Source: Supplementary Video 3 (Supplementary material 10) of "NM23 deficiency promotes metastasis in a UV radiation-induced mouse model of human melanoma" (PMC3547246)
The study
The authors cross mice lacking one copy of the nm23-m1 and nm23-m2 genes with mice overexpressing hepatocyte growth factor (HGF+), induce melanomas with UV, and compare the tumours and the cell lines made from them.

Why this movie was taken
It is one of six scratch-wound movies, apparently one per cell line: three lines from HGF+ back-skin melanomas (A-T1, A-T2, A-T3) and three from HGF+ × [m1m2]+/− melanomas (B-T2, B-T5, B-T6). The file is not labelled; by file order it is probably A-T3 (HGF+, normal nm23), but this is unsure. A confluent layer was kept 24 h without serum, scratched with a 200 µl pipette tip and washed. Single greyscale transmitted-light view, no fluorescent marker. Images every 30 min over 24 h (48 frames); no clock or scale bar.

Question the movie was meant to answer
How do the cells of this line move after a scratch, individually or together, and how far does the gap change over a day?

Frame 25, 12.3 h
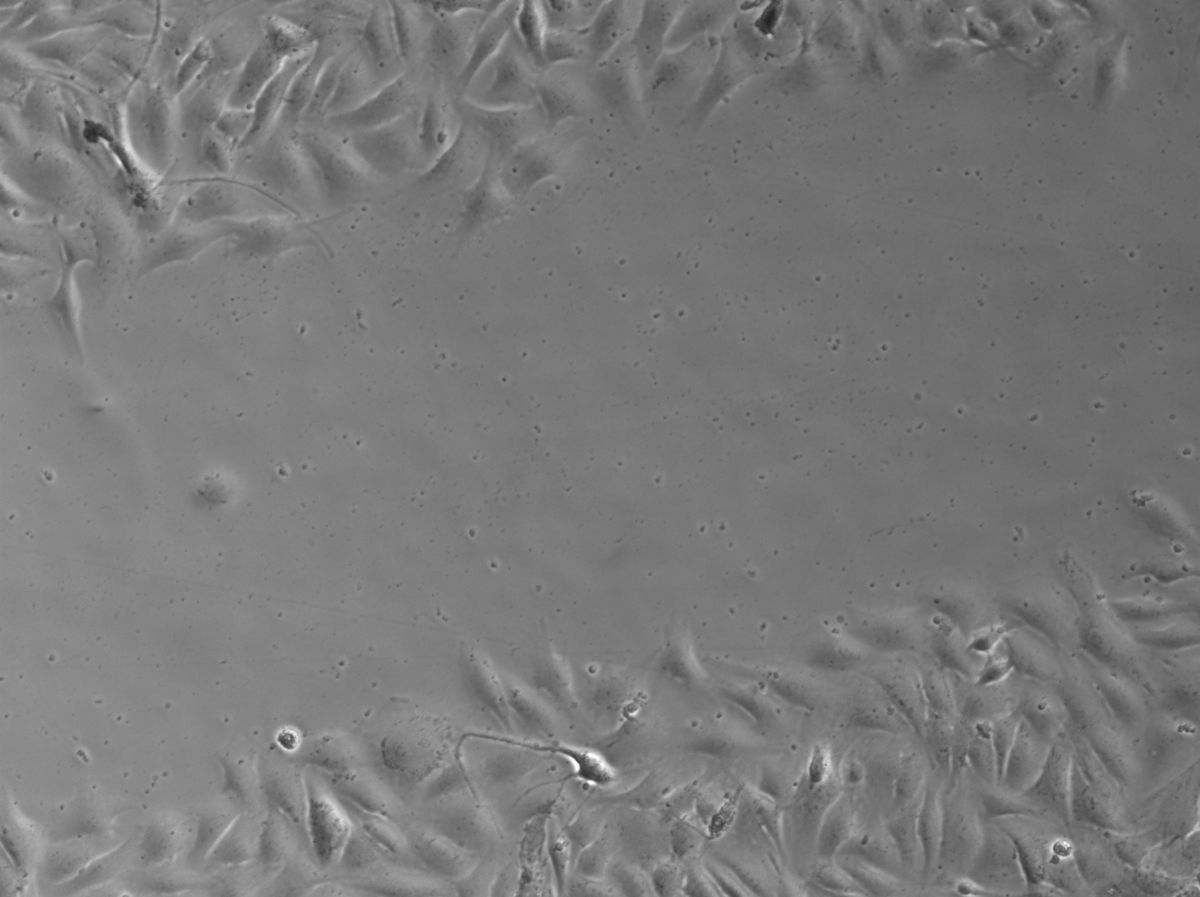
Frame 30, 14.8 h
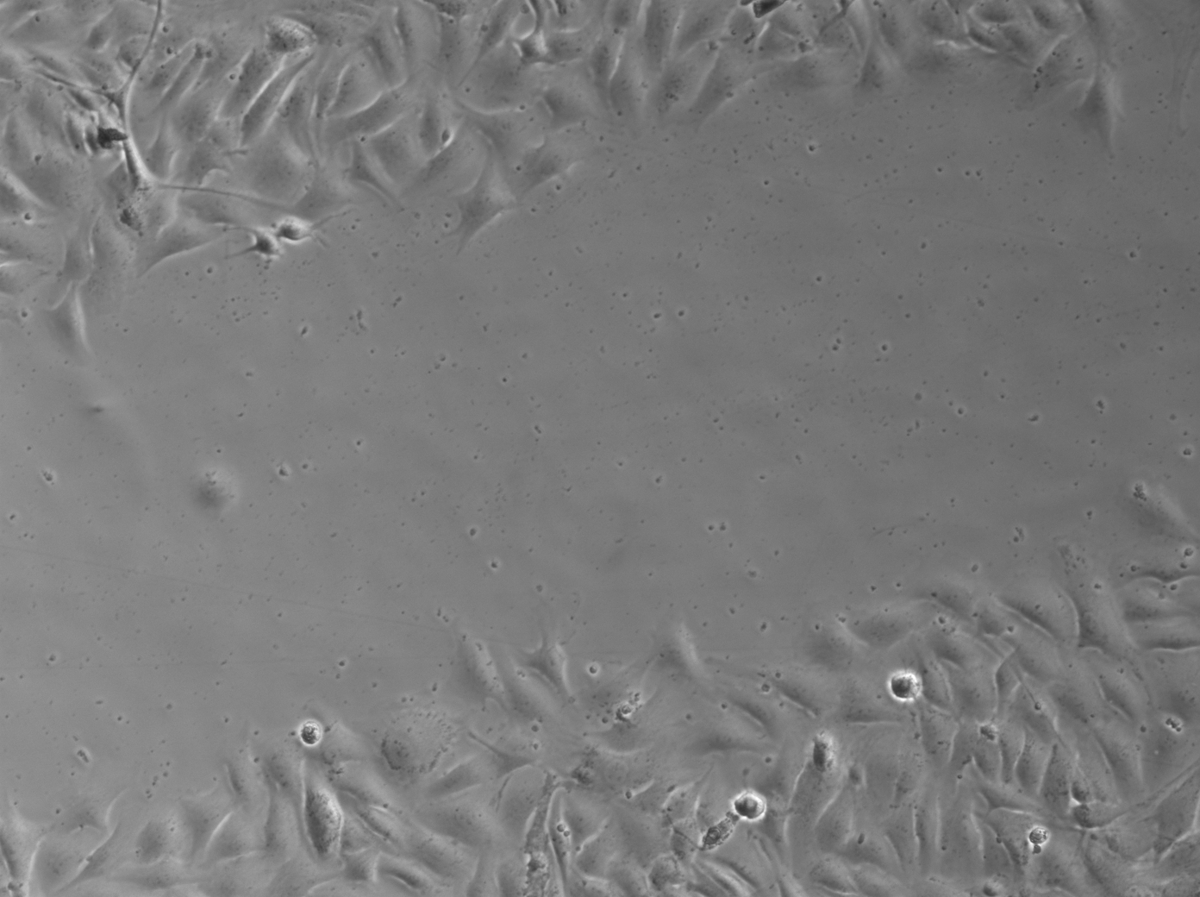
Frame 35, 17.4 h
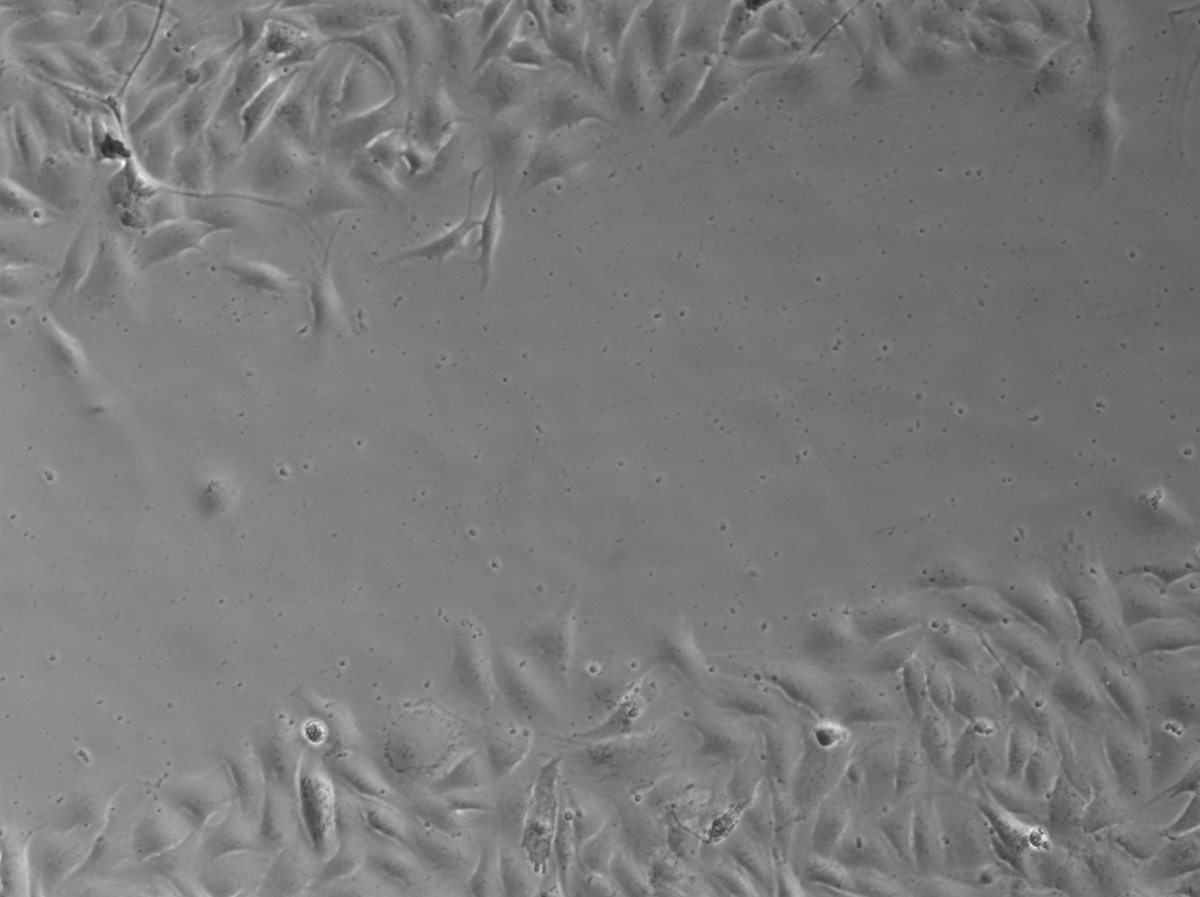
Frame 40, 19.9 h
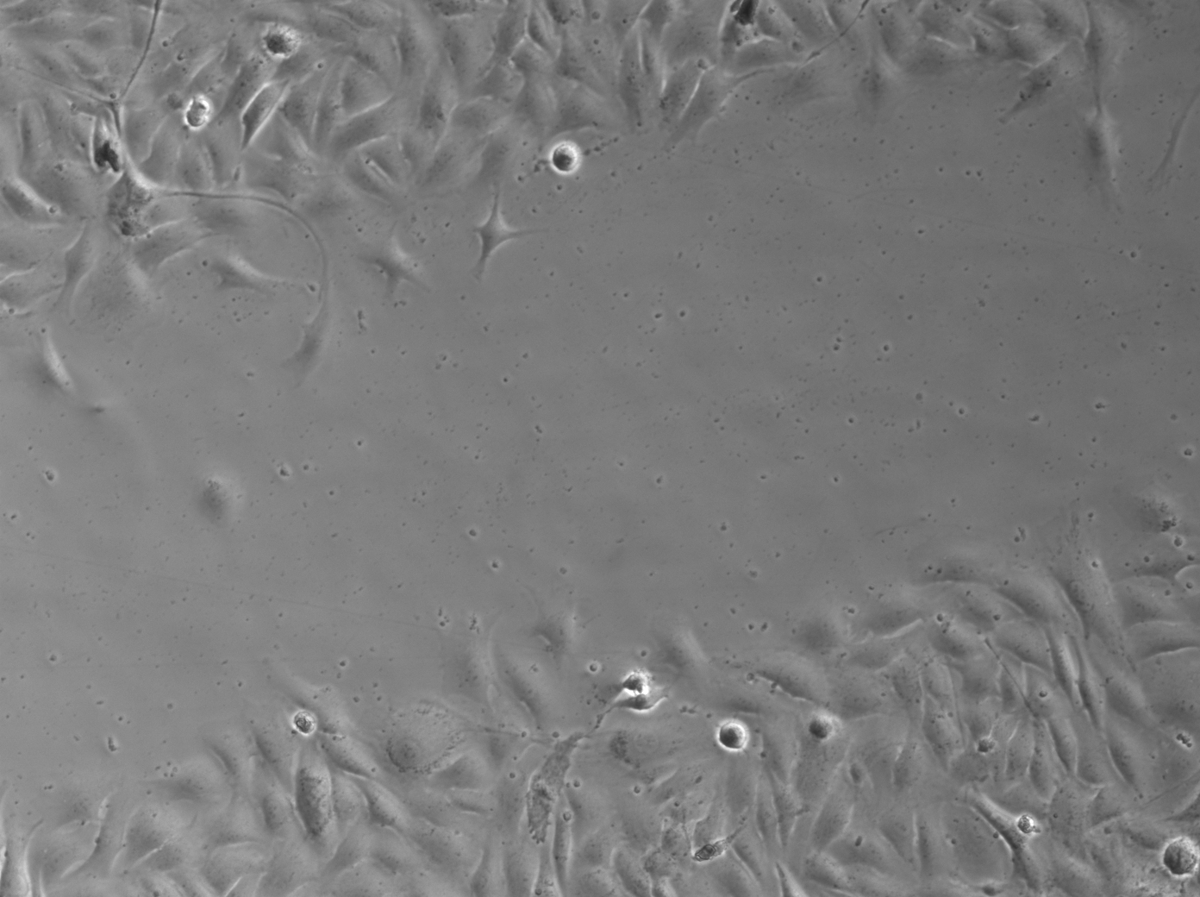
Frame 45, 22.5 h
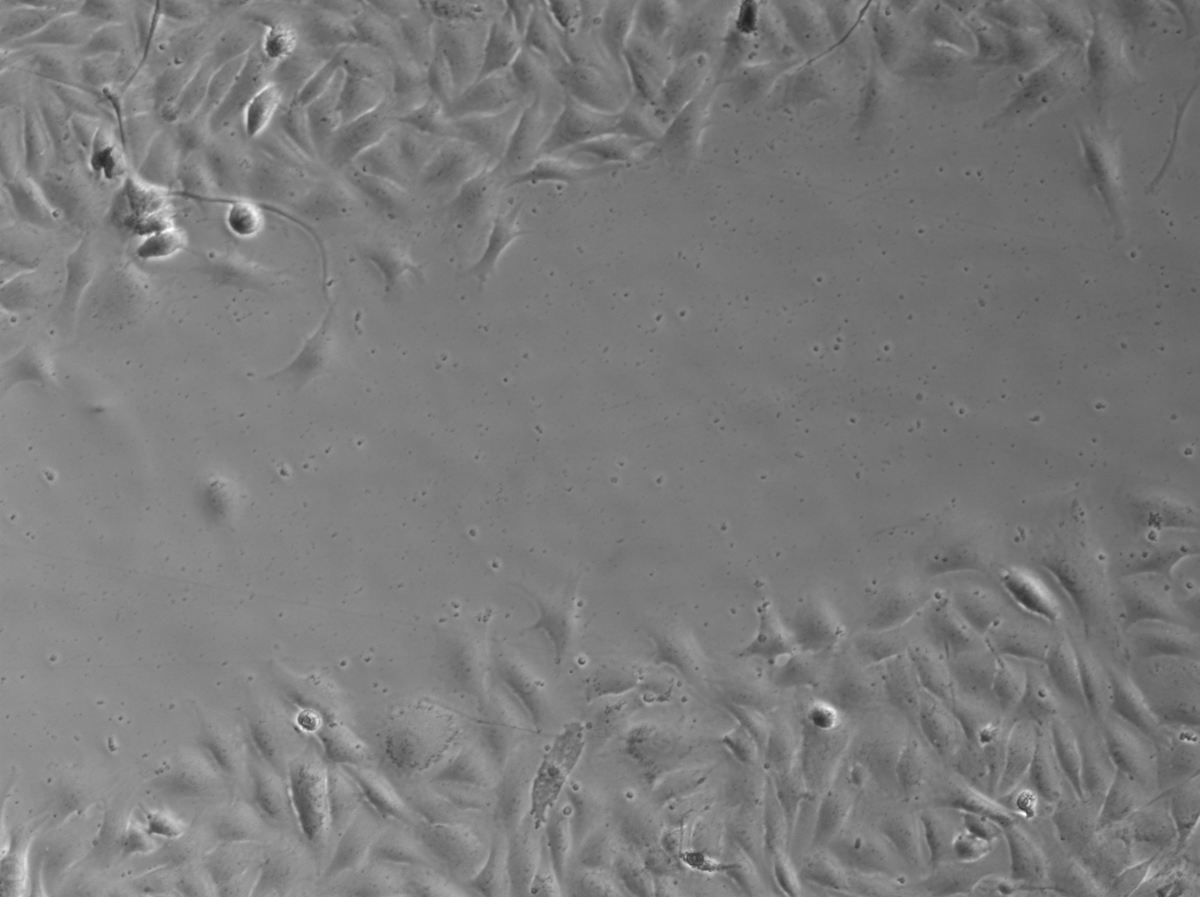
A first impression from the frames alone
Most cells that break out of the upper front are newborn daughters, and their outward drive is transient. Frames: three edge divisions yield spindles that lead into the gap within about 1-3 h; by 19.9-22.5 h they stall, turn or become star-shaped. A far-end spindle not seen to divide also advances. Knowledge: mitotic cells dismantle much of their adhesion and rebuild it afterwards. Inference: mitosis may open a short window in which a cell can leave its neighbours, so division would drive escape as well as add cell number. The sample is small and daughters of the 20.4 h edge division instead lie along the border.

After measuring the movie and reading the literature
Newborn cells surge briefly into the wound gap
In two slow-moving mouse melanoma lines, about half of the edge divisions we scored (7 of 15) gave a daughter that stretched into the empty gap within one to three hours, but a cell never seen to divide travelled just as far, so division is not shown to cause escape.

Two tests that the claim needs are missing: a comparison with undivided edge cells matched for position, and a block of division. Cause is therefore untested, and several measurements speak against the strong form.

The movie shows a slow HGF+ melanoma line, matching A-T3 in Fig. 5b, whose two fronts creep together. At frames 22, 29 and 32 a border cell rounds and splits, and its daughters become spindles. The four leading daughters, tracked by hand, move out for up to three hours (11-21 px/h) and then slow or stop; the third pair turns star-shaped and the sheet catches up. Stage drift is only about 3 px.

The account is selective. Of eight scored upper-edge divisions, three break out; five leave daughters in or along the border. Of six late leaders, four are daughters; two were not seen to divide. One of these, the far-end spindle, travels 145 px, farther than any daughter, at a steady 7-11 px/h. The third mother had already crawled outside before dividing.

A contour test shows the upper front advancing about 35 px around divisions against about 15 px at random times (p=0.012). It holds over window settings, but weakens to p=0.036-0.108 without three doubtful events, and the five divisions without breakout give the same advance. It therefore shows local spreading after division, not escape. The contour stays above background in the next three hours, so it does not show the transient seen by hand. The lower front is not significant (p=0.071-0.222).

In the A-T2-like movie four of seven scored edge divisions, all late, are followed by a daughter stretching into the gap; three earlier ones are not, and early spindles there advance with no division seen. The contour test failed in that movie. In one crop of the B-T5 movie many cells leave the front with no division seen just before, though they were not tracked one by one. Three movies were viewed only as overviews.

Over two movies, then, 7 of 15 edge divisions give an outward daughter. The simplest reading is respreading: a border cell makes two small cells with free substrate on one side. An adhesion window is weakly supported, and published force measurements find that mitotic cells hold their neighbours more tightly (PMC10104879). The source passages mention only 'occasionally single cells'. I rate this a modest new case of a known behaviour.

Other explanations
1. Mitosis opens an adhesion window and promotes escape or a real motility burst: about 20%. For: 4 of 6 late leaders are daughters; upper-front association in time; 4 of 7 in the A-T2-like movie. Against: 8 of 15 divisions without breakout; undivided spindle goes farthest and steadily; lower front not significant; PMC10104879 finds mitotic cells adhere more strongly to neighbours.

2. Position or selection: uncrowded border cells both divide and move: about 10%. For: mother C led before dividing. Against: the local front at A, B and C advanced only 0, 11 and 4 px in the 3 h before.

3. Chance or detection bias: about 5% as the whole account. New daughters are contrasty and easily noticed, events were chosen unblinded, and p rises to about 0.1 in some settings when doubtful events are dropped. Against: body displacement of tens of px by hand tracking.

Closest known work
Nearest opened: PMC10104879 (selected passages). Mitotic cells reduce matrix adhesion strengthening and hold neighbours more strongly; after division daughters rebuild adhesions, spread and resume a polarised shape. Same: rounding and respreading. Differs: no wound edge. Left as new: only the count that about half of the scored edge divisions in two lines give a short outward excursion.
Abstract only: PMC6131553, sheet migration in a G1/G0 environment, no daughter escape; PMC6110746, leaders selected by follower mechanics; PMC4931277, shape before mitosis biases daughter fate.
Seven searches found no paper on escape from a wound edge against time since division; that is not proof of absence.

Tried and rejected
Two long scripts returned nothing. The robustness test of a check was rewritten and run for the main movie. Its A-T2 repeat ran but the overlay shows the contour lying in empty gap, so its numbers (upper p=0.018-0.221, lower p=0.290-0.724) are not used either way. Automatic mitosis detection failed in MOESM9; divisions there were read by eye. Drift and repeated frames rejected as causes. Not run: matched undivided edge cells, blinded tracking, and all fronts of MOESM8, 11, 12 and 13; blocking division cannot be done from movies. The strong form, that division is what lets cells escape, is not upheld.

